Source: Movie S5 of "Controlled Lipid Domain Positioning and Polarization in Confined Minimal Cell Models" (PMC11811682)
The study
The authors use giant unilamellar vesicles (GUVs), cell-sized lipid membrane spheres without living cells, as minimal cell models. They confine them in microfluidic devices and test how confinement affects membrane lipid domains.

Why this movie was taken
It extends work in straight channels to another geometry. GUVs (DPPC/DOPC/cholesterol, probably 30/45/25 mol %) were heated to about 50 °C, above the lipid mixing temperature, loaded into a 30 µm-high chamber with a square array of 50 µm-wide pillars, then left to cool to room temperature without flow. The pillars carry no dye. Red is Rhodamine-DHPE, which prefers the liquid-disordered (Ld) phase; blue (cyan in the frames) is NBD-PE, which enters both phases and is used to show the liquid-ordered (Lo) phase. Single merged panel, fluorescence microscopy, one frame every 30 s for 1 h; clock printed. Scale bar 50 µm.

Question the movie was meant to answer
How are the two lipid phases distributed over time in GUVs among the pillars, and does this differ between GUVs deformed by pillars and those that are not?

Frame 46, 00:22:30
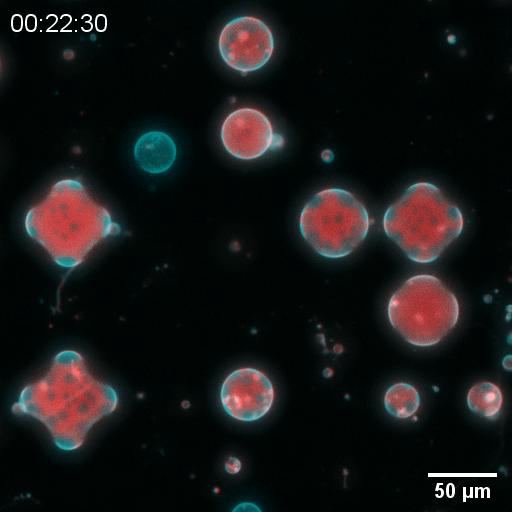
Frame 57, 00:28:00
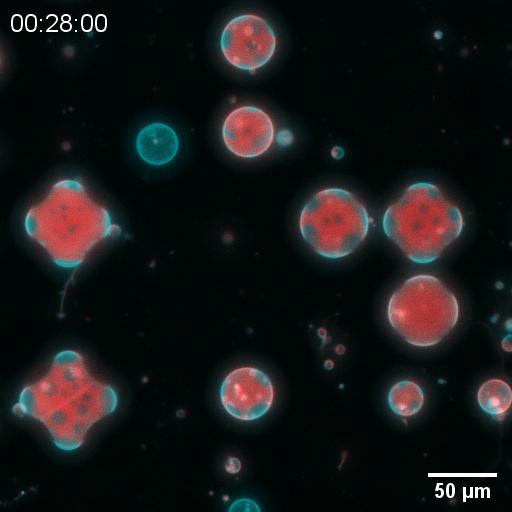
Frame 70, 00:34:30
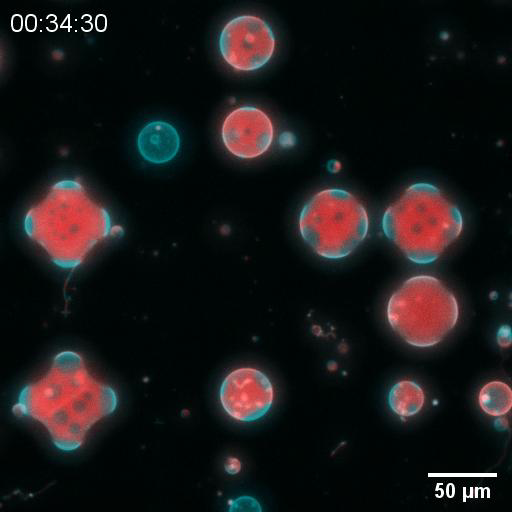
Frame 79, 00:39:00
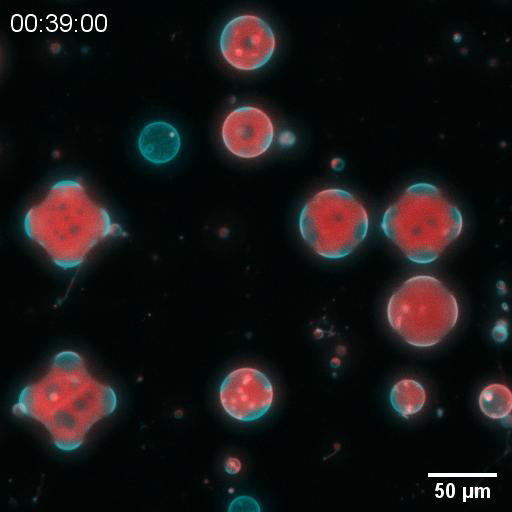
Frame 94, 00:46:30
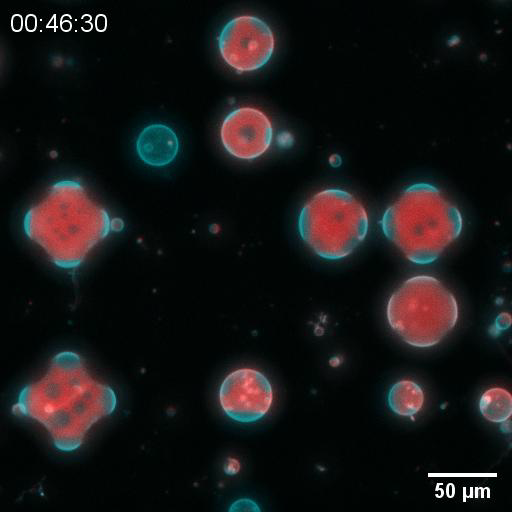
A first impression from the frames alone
Pillar-indented vesicles place Lo membrane in all four curved lobes and keep Ld on the flatter faces. The frames show NBD-rich, rhodamine-poor caps in every lobe of three strongly indented vesicles, while rhodamine stays on the faces and flanks. Stiffer Lo membrane is expected to avoid curvature, so bending stiffness alone predicts the opposite. Two other causes are possible. A phase border across a narrow lobe is short, which lowers line energy. The lobe side walls are also the only membrane not pressed against pillar, ceiling or floor, so wall contact could favour Ld. The vesicle that never demixed has similar lobes without strong caps, so geometry alone does not create the signal.

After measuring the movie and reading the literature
Minority lipid phase gathers in gaps between pillars
In this movie three vesicles strongly squeezed between four pillars, and a fourth partly, collect their scarcer, stiffer membrane phase in the bulges that poke into the gaps, which is the source paper's own headline result.

The observation is real. Of five vesicles indented by pillars in this movie, three end with NBD-rich, rhodamine-poor (Lo) caps in all four gap-facing lobes, one does so partly, and one, which never visibly demixed, does not. None of four undeformed vesicles shows lobe-aligned order. At one hour the rim's red fraction is 0.22-0.39 in the lobes and 0.52-0.57 on the pillar-side flanks of the three named vesicles. Their fourfold term is -0.117 to -0.199 over all settings tried, against -0.012 to -0.026 in the undemixed vesicle with similar lobes, so projection through a curved rim does not make the pattern. The red-only movie of the same field agrees.

Three details narrow the first reader's account. One named vesicle was not yet ordered at frame 46. A fourth, weakly indented vesicle joins in unevenly. Lo spots persist on the faces.

The cause is not measured anywhere. No energy was calculated, and no Lo-rich pillar movie exists. What can be checked is whether one phase always takes the free membrane. It does not: in Movie S1, where Lo is the majority, Ld takes the ends (2 of 2 vesicles by eye, one measured cleanly), while in S3, which is Ld-rich, Lo does (1 of 1). A still of the same square array shows four Ld lobes on a Lo-rich vesicle. Neither bending stiffness nor Ld-favouring walls can alone give both.

The minority rule is nevertheless a tendency. Counting the paper's Table S2, 55 of 82 channel vesicles polarise toward their minority phase and 23 against. Exceptions lean one way: 4 of 25 when Lo is the minority, 19 of 57 when Ld is, and 9 of 13 at 40-49% Ld. A weak extra lean of Lo toward free ends is possible, but the authors say that their segmentation overcounts Lo at tips. Line energy with kinetic trapping remains the best mechanism; suppressed bulging at walls and edge curvature gradients, both mentioned by the authors, cannot be separated from it.

The finding is in the source paper. Its text says that areas between pillars dictate localisation of the minority phase, cites this movie, contrasts undeformed vesicles, and shows it in Fig. 5, the graphical abstract and Fig. S5. One small mismatch remains: the undemixed vesicle does not fit the wording that all sufficiently deformed vesicles had poles. Nothing in the observation is new, so it scores low.

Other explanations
1) A phase-specific preference of Lo for the free lobes (or of Ld for walls, the first reader's rival). As sole cause about 3%: the Lo-rich still in the same array has Ld in four lobes, and S1 has Lo along the walls (2 of 2 GUVs). As a secondary contribution about 25%: Table S2 exceptions lean toward Lo at the ends (19 of 57 with Ld minority vs 4 of 25 opposing with Lo minority). Not tested in pillars; projection and segmentation bias could give the same lean.
2) Classical bending: stiffer Lo should avoid curvature, opposite to this movie. As main cause about 1%. The paper argues that curvature is too low for sorting.
3) Walls suppress bulging or slow domains of either phase, or curvature gradients along edges carry domains to free regions: about 25% as main cause. Compatible with the reversal and named by the paper; not separable from line energy here.
4) Widefield projection brightening curved rims: under 1% as cause. Undemixed vesicle -0.012 to -0.026 vs -0.117 to -0.199.

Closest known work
PMC11811682 (opened, read in full): the source paper. Same movie, same observation, same line-energy reading, with a composition swap. What is left as new: nothing in the observation; only the recount of Table S2, which shows that the exceptions lean toward Lo ends. Its ref. 17 (not opened; known only through this paper) is described as one GUV compressed to a pancake in which the minority phase left the wall contacts. PMC3565373 (opened by keyword): theory of adhering two-component vesicles split into bound and unbound segments; similar segmentation, but driven by phase-specific affinity and not a test of pillar lobes. PMC10784401 and PMC13706962 (not opened; abstract openings only): vesicle-domain theory; no pillar result stated there.

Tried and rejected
First rim profile on the touching pair was contaminated by the neighbour (S lobe of the upper vesicle read 0.65); repeated with a capped radius. The weakly indented vesicle reads -0.111 in a check and -0.121 in a check because of that cap. Fixed-point lobe ratios are not used for timing because vesicles drift. The left GUV of S1 has inconsistent bounding boxes and is not quoted. Phase-specific curvature or wall preference as sole cause was rejected by the phase reversal, but was kept as a possible minor contribution after Table S2 was counted. My earlier 95% for the minority rule was too high. Searches found no earlier pillar-array report in the open literature.

